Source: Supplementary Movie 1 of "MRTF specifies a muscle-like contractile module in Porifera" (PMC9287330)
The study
The authors grow small, transparent sponges from gemmules in dishes and ask how sponges, which lack recognised muscles and neurons, move their tissues. They stimulate sponges mechanically, with ink or with drugs, film them, and measure the width of the incurrent and excurrent water canals over time.

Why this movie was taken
It is the mechanical-stimulus example, with no drug named, against which drug-treated sponges can be compared. According to the methods, sponges are shaken on a vigorous rocking platform for 3 min, then moved to an inverted microscope, so the shaking itself is not filmed. One whole sponge is seen in transmitted light, in greyscale, with no fluorescent marker and a single panel. The printed clock (h:min:s) runs from 00:00:00 to 01:20:00 over 241 frames, about 20 s apart. No scale bar is visible in the frames. The paper does not say what the large dark round body is.

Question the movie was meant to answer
After mechanical stimulation, do the sponge's outline and internal spaces change, and if so where, when and in what way?

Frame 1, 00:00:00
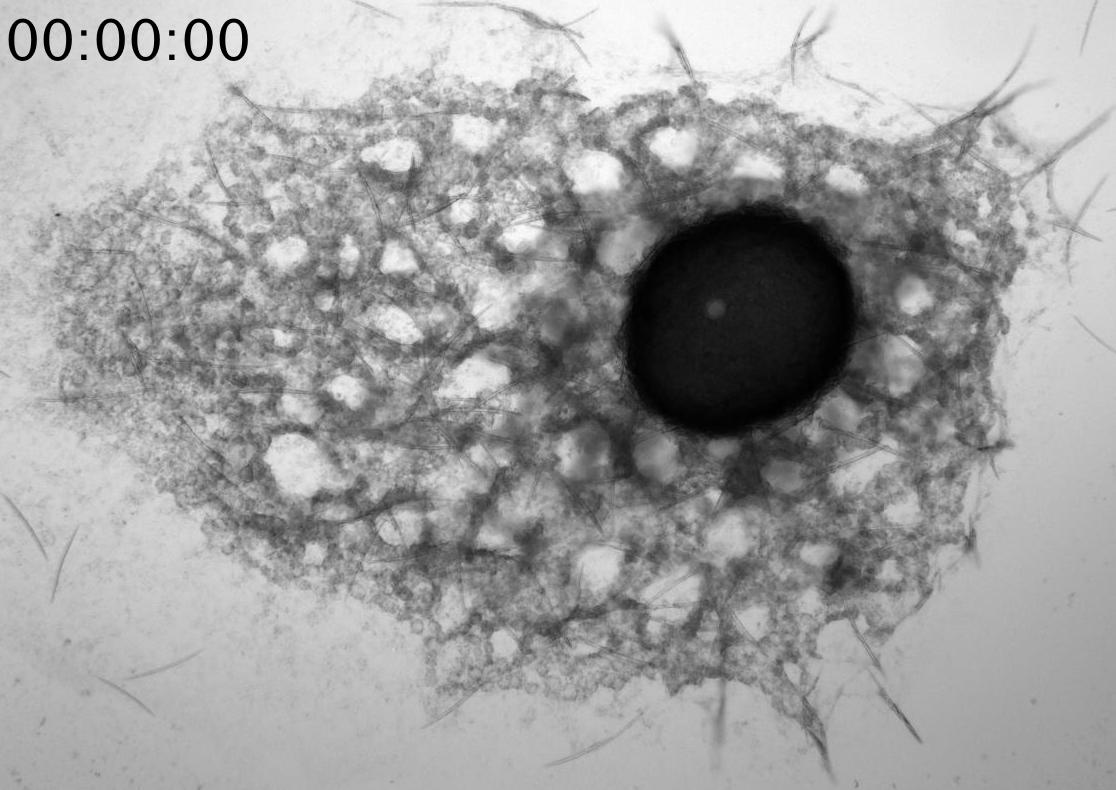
This juvenile freshwater sponge is essentially a living pump wrapped in thin epithelia. In Ephydatia generally, flagellated choanocytes gathered in small chambers draw water through surface pores (ostia) into a subdermal space and incurrent canals, then push it through excurrent canals to a chimney, the osculum. Flat pinacocytes cover the body and line the canals, with a cell-rich mesohyl between them and siliceous spicules holding up the tissue. With no recognised muscle or neurons, shape change must come from other cells; other work points to actomyosin-bearing pinacocytes. The experiment asks whether shaking triggers coordinated changes in these canals and in the outline, as in the inflation-contraction "sneeze" described in sponges.

Shaking has already ended, so this frame is the earliest filmed state, not an unstimulated baseline. The canal system is open: many clear lumens of varied size, where light crosses little tissue, interrupt a granular body whose fine rounded units are probably choanocyte chambers. Incurrent and excurrent spaces cannot be told apart here, and no osculum is identifiable. Spicules cross the tissue and project past its irregular margin. The opaque sphere is probably the gemmule husk from which the sponge hatched. One frame cannot show whether a response has begun.

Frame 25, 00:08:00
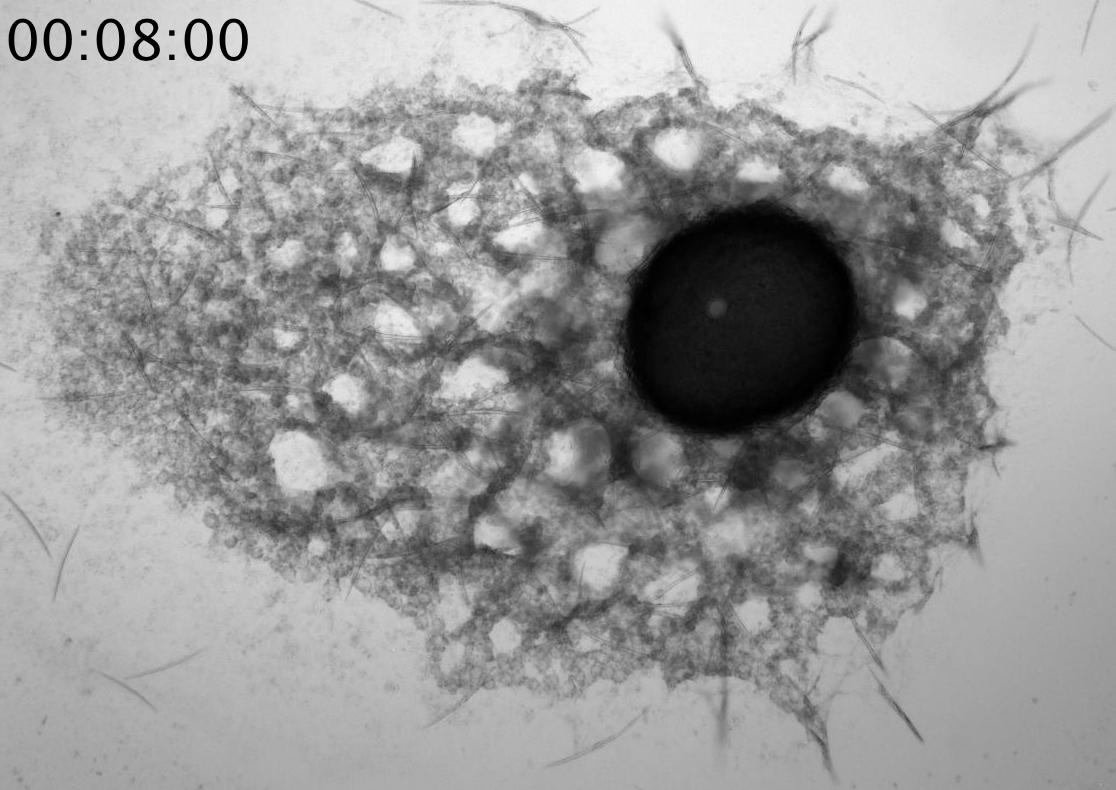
The canal system has begun to remodel unevenly, while the body as a whole has neither contracted nor spread. Over these 8 minutes the outline stays almost the same. On the side away from the dark sphere, the largest lumen loses about a tenth of its clear area as granular tissue closes in from one edge, and some smaller neighbours shrink. Narrowing is at least as strong near the sphere: one lumen above it and one toward the lower border each lose about a third of their area, and spaces on its outer flank dim as tissue covers them. Meanwhile a few other spaces beside and below the sphere become clearer and rounder, and a small gap opens near the upper margin. The change is gradual and is plainest in the last few minutes, when curved, darker walls also stand out between the lumens.

Narrowing alongside widening argues against a uniform squeeze. It could mean that water is moving between compartments, perhaps as an early inflation phase in which excurrent canals swell against incurrent spaces, with pinacocyte tension reshaping the walls. That is a guess: the two canal types still cannot be told apart, and ordinary, unstimulated remodelling could look similar.

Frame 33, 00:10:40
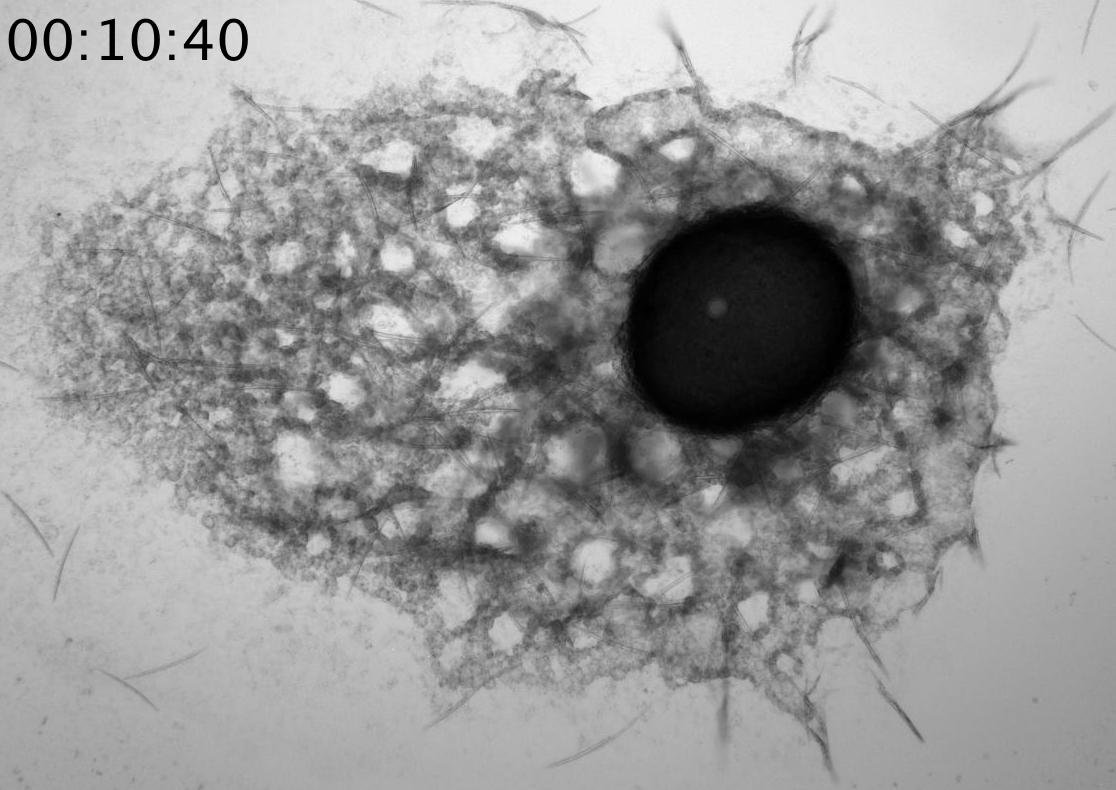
The response has become regional: dense tissue pulls back from the margin around the sphere, and a thin-walled, pale space opens between it and the body edge. Along the upper border this starts at about 9 min and is fastest after 9:40, ending as a translucent band under a smooth, sharply defined outer epithelium. A fainter pale strip forms along the border farther round the sphere. The body's footprint hardly changes, so tissue is being redistributed inside a nearly fixed outline.

As the band opens, the clear lumens between it and the sphere shrink or become covered, and the large lumen on the opposite side also loses clarity. Several others stay open, so narrowing is not synchronous across the body. Pinacocytes may be tightening around some canals while displaced water fills a peripheral compartment. This strengthens the inflation reading, but whether the band is a swollen excurrent canal or subdermal space is unresolved, and neither actomyosin nor flow is visible.

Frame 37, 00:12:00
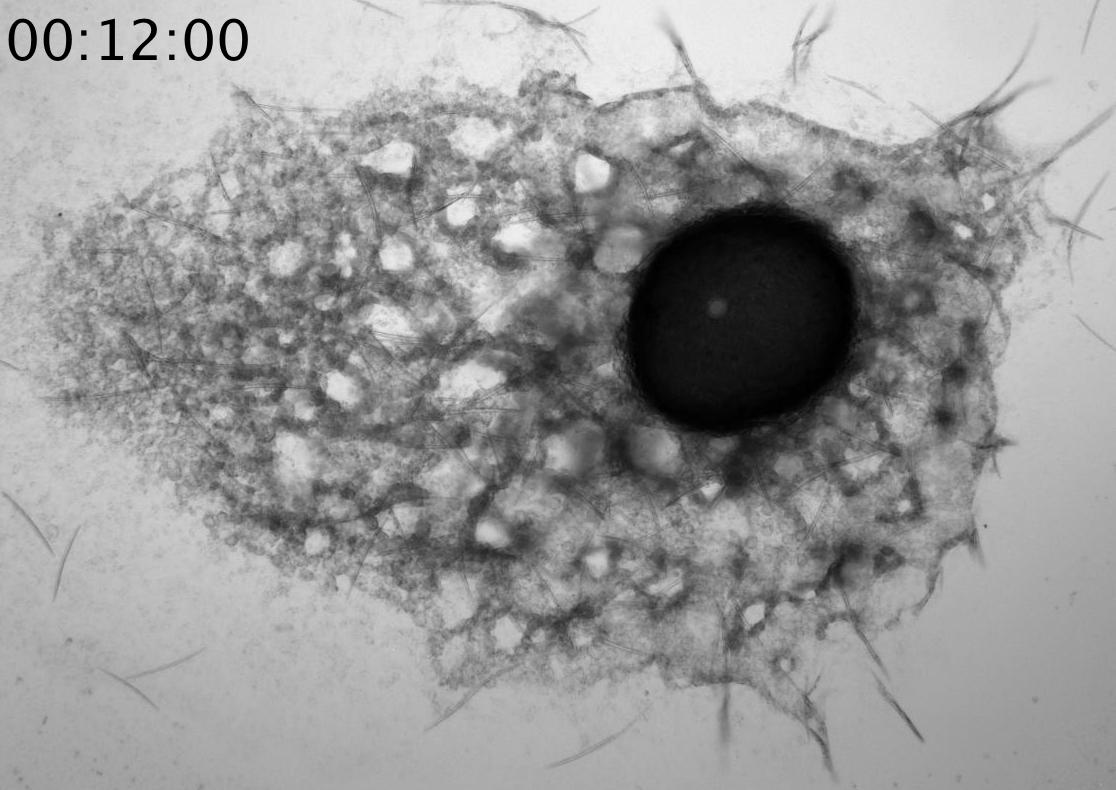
The closing of lumens now spreads through much of the half that holds the sphere, while most of the far half stays open. Above the sphere, one lumen collapses to a slit by about 11:20 and a neighbour shuts to a dark patch. Along the lower side, several large openings shrink progressively to small holes, and those near the outer margin beside the sphere dwindle too. Most wide lumens in the opposite half barely change, although the largest, near its lower edge, keeps fading as granular tissue covers it. This looks like contraction spreading regionally, though a single origin is not clear.

Small dark patches mark some closing sites, probably where canal walls bunch together. Meanwhile the pale peripheral band persists, and tissue below the sphere becomes more translucent, as if water thins or spreads it. The outline still hardly moves. Rounded spaces beside the sphere stay open, suggesting that one canal class narrows while another holds or fills. This fits pinacocytes constricting incurrent canals as excurrent spaces inflate, but canal identity remains a guess.

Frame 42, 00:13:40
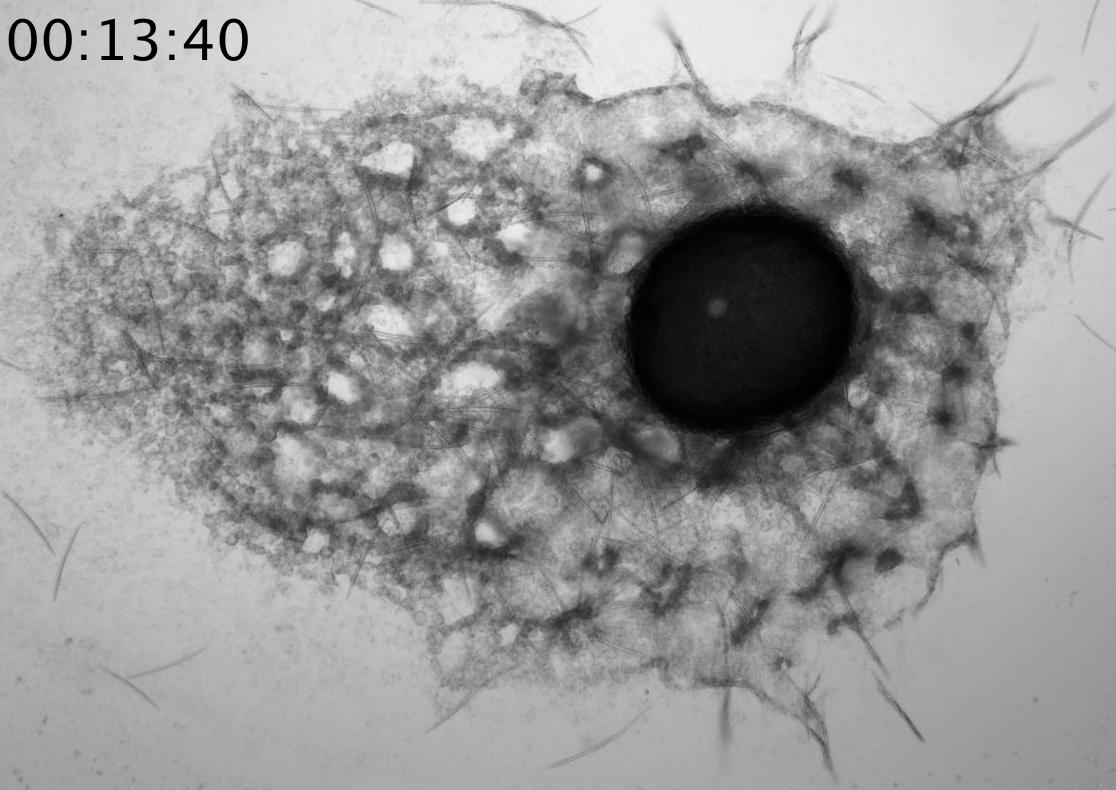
The closing of canals is now nearly complete around the sphere and reaches the middle of the body. The last sizeable lumen above the sphere shrinks steadily to a pinhole, and the small holes along the lower side and far margin close or nearly close, most of them by about 13:00. A lumen on the border with the far half also narrows, while wider ones beyond it stay open. This supports a contraction advancing across the sponge rather than a simultaneous squeeze.

The rounded spaces beside the sphere, which I suggested were holding open as a separate canal class, now narrow and flatten too, so that contrast looks weaker.

Dark, branched patches sharpen where lumens closed, probably canal walls and mesohyl drawn together by contracting pinacocytes. Between them the tissue turns paler and spicules show more clearly, consistent with water moving into neighbouring or overlying spaces. The outline barely moves, so the displaced water probably stays largely inside, though flow is not visible.

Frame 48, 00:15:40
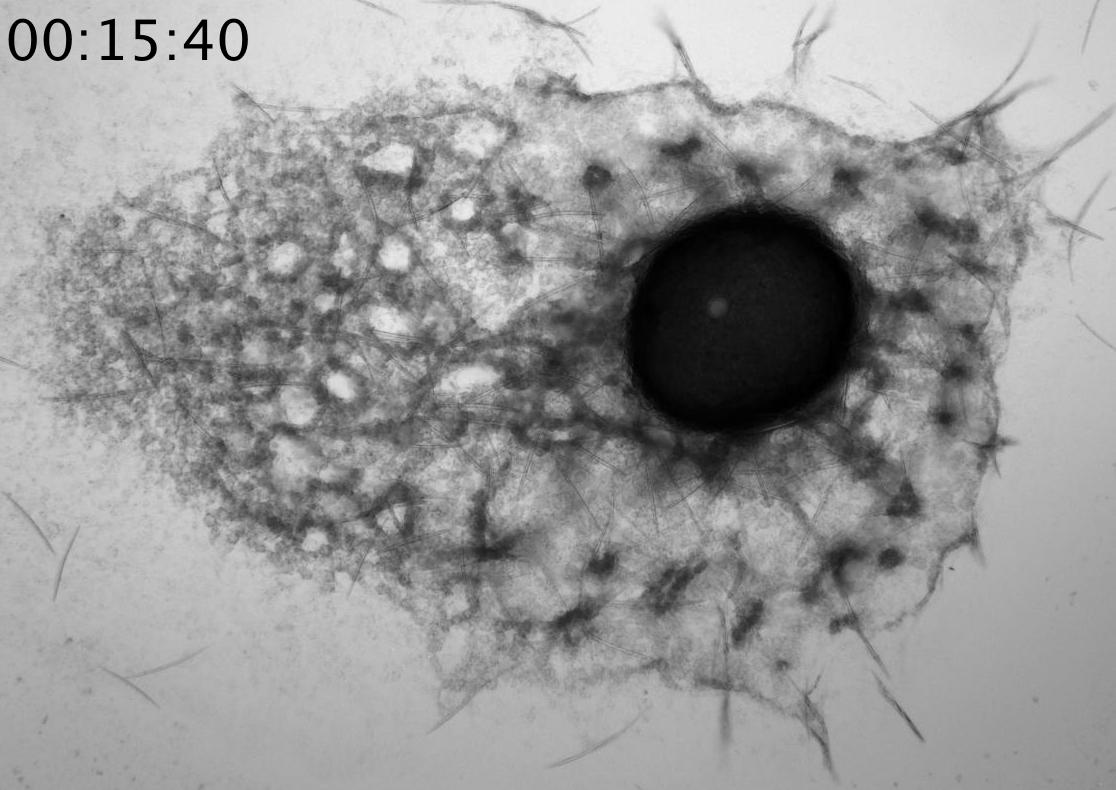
The contraction now finishes closing the canals around the sphere and pushes its edge toward the middle of the body. The last pinhole above the sphere becomes a dark spot by about 14:40. The lumen at the lower middle shrinks to a dark, branched patch by about 15:20, and one on the border with the far half loses most of its opening. The far half still keeps its wide lumens, with only slight narrowing in those nearest the border, so the response continues to advance by region.

The rounded spaces beside the sphere shrink steadily to slits or close, so my idea that they were a canal class holding open should be dropped; they may simply have closed later.

Where they collapse, dense tissue gathers into a dark cord running from the sphere toward mid-body, while tissue on either side turns paler. Contracting pinacocytes are probably bundling canal walls and mesohyl as water fills neighbouring spaces. The fixed outline fits internal redistribution, though some water could leave unseen.

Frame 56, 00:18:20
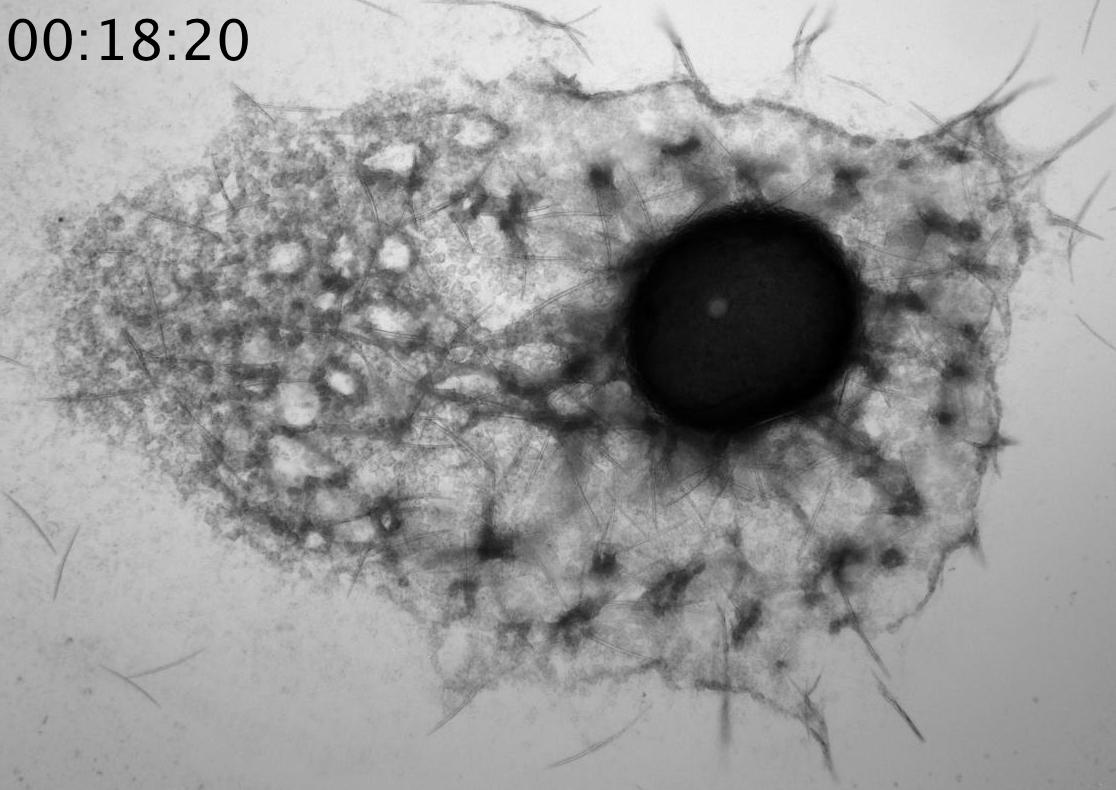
The contraction front now crosses mid-body and takes the first lumens of the far half. The round lumen at the upper border holds until about 17:20, then collapses within a minute to a pinhole beside a growing dark, branched patch. Its lower counterpart shrinks more gradually to a dark-rimmed pore, and the elongated central lumen thins to a slit. Farther out, most lumens remain open, so closure is still reaching different regions at different times.

Behind the front, pale compartments appear and enlarge within the dense cord, mainly after 16:40, splitting it into dark strands. The cord is therefore not simply compacting, as I described it. These compartments are veiled by granular tissue, unlike the clear lumens, so they may be a second set of spaces filling as the first empties, possibly excurrent canals. In the bright mid-body patch, rounded units, probably choanocyte chambers, stand out individually, consistent with tissue being thinned or stretched. The outline remains nearly fixed.

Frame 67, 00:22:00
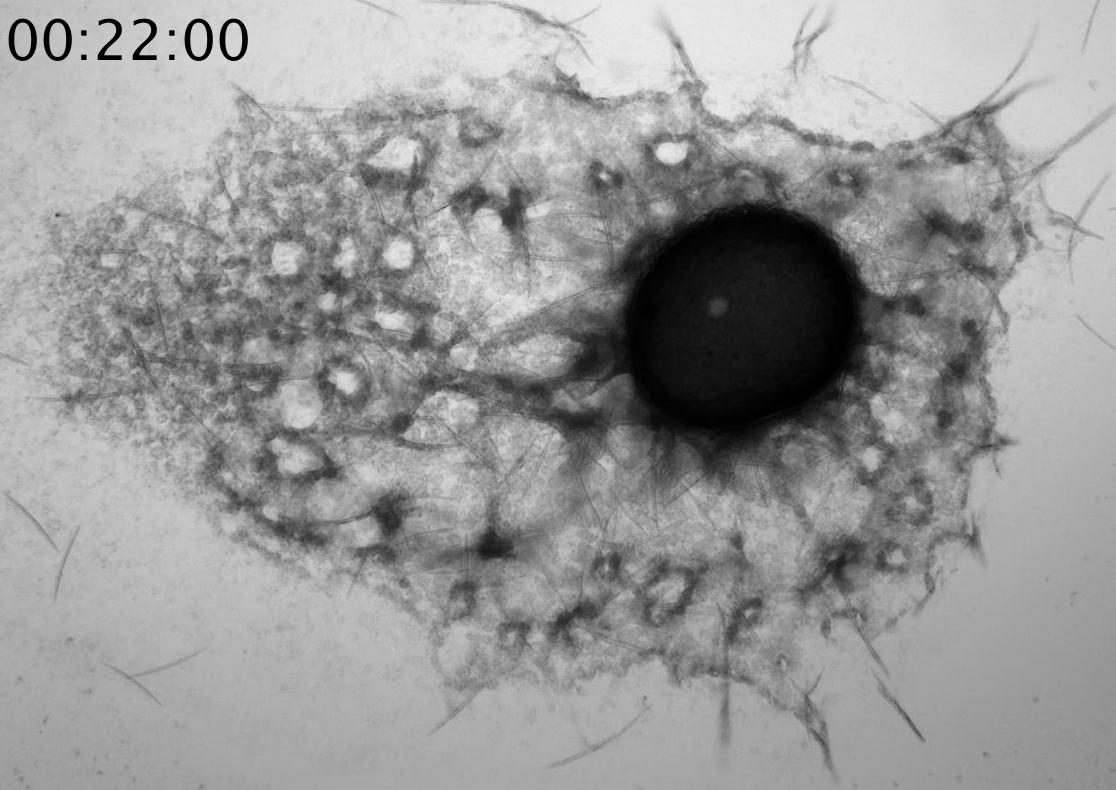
The first-closed region now starts to relax and reopen while contraction is still travelling outward, so the two phases overlap in one body. Along the lower border, two dark patches have become rings with pale centres by 20:40. Above the sphere, the dark patch left by a collapsed lumen stays shut to about that time, opens as a slit by 21:20 and is a clear, round opening by 22:00, when its neighbours and patches along the outer border also begin to show pale centres. Reopening at the same sites, above and below the sphere within about two minutes, suggests pinacocytes lose tension and the canals refill, leaving their architecture intact.

Bordering the far half, the upper lumen instead shuts to a dark patch by about 20:00 and lower-edge lumens narrow or darken, though several inner ones stay open. A veiled mid-body compartment swells and exposes rounded, probable choanocyte chambers, so filling continues beside the closing canals.

The upper margin near the sphere draws slightly inward and crinkles late in the interval, the first sign that the inflated border space may be emptying. Whether water leaves or passes into the reopening canals is not visible.

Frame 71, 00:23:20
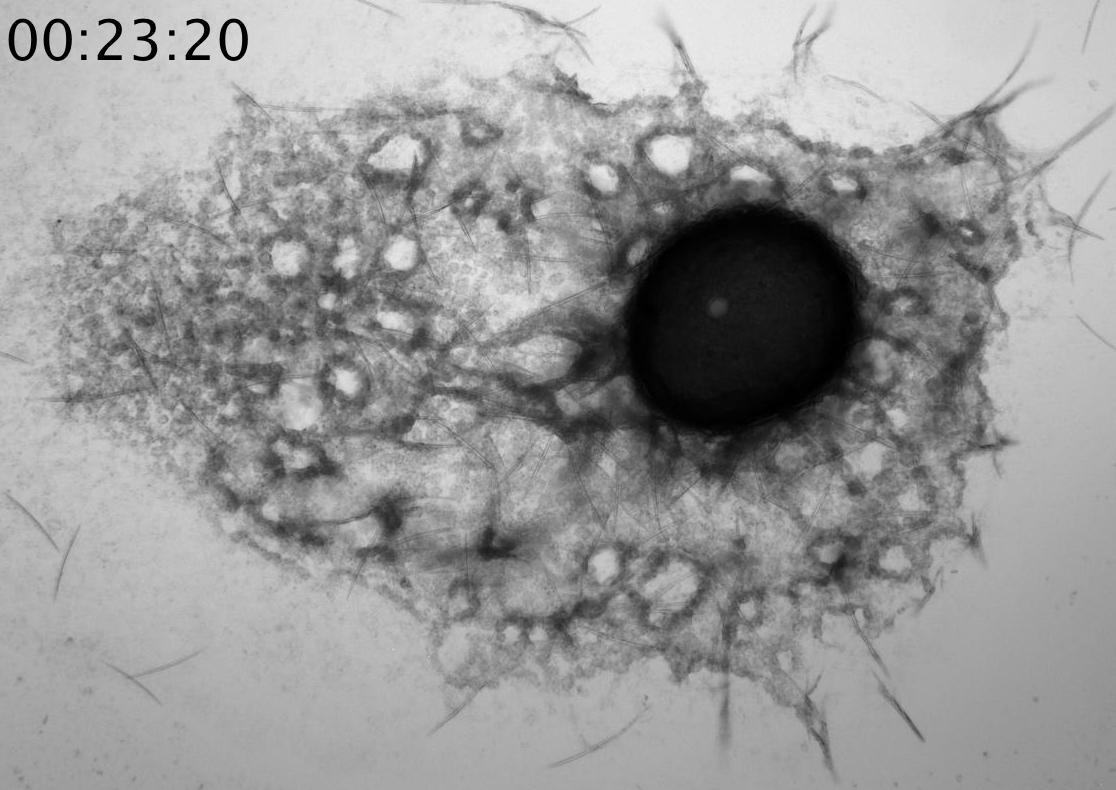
The relaxation phase now spreads around the sphere, and canals there refill together within about 80 s. Above the sphere, the first reopened lumen keeps widening, while its neighbours go from dark rings to clear openings. A ring against the sphere's flank also gains a pale centre, and several lumens along the lower and far borders enlarge steadily. Pinacocytes probably release tension, letting water re-enter canals that had been pinched shut.

Mid-body lags behind. The dark patch at the upper border breaks into small rings with pale centres, an early sign of loosening, but its dense counterpart near the lower edge stays shut. Just inside the far half, a lower lumen still narrows, so the wave of relaxation appears to follow contraction across the body.

The veiled mid-body compartment flattens as these canals reopen, and the margin above the sphere stays crinkled. This is consistent with the second set of spaces giving up water as the first refills, though some could leave through an unseen osculum.

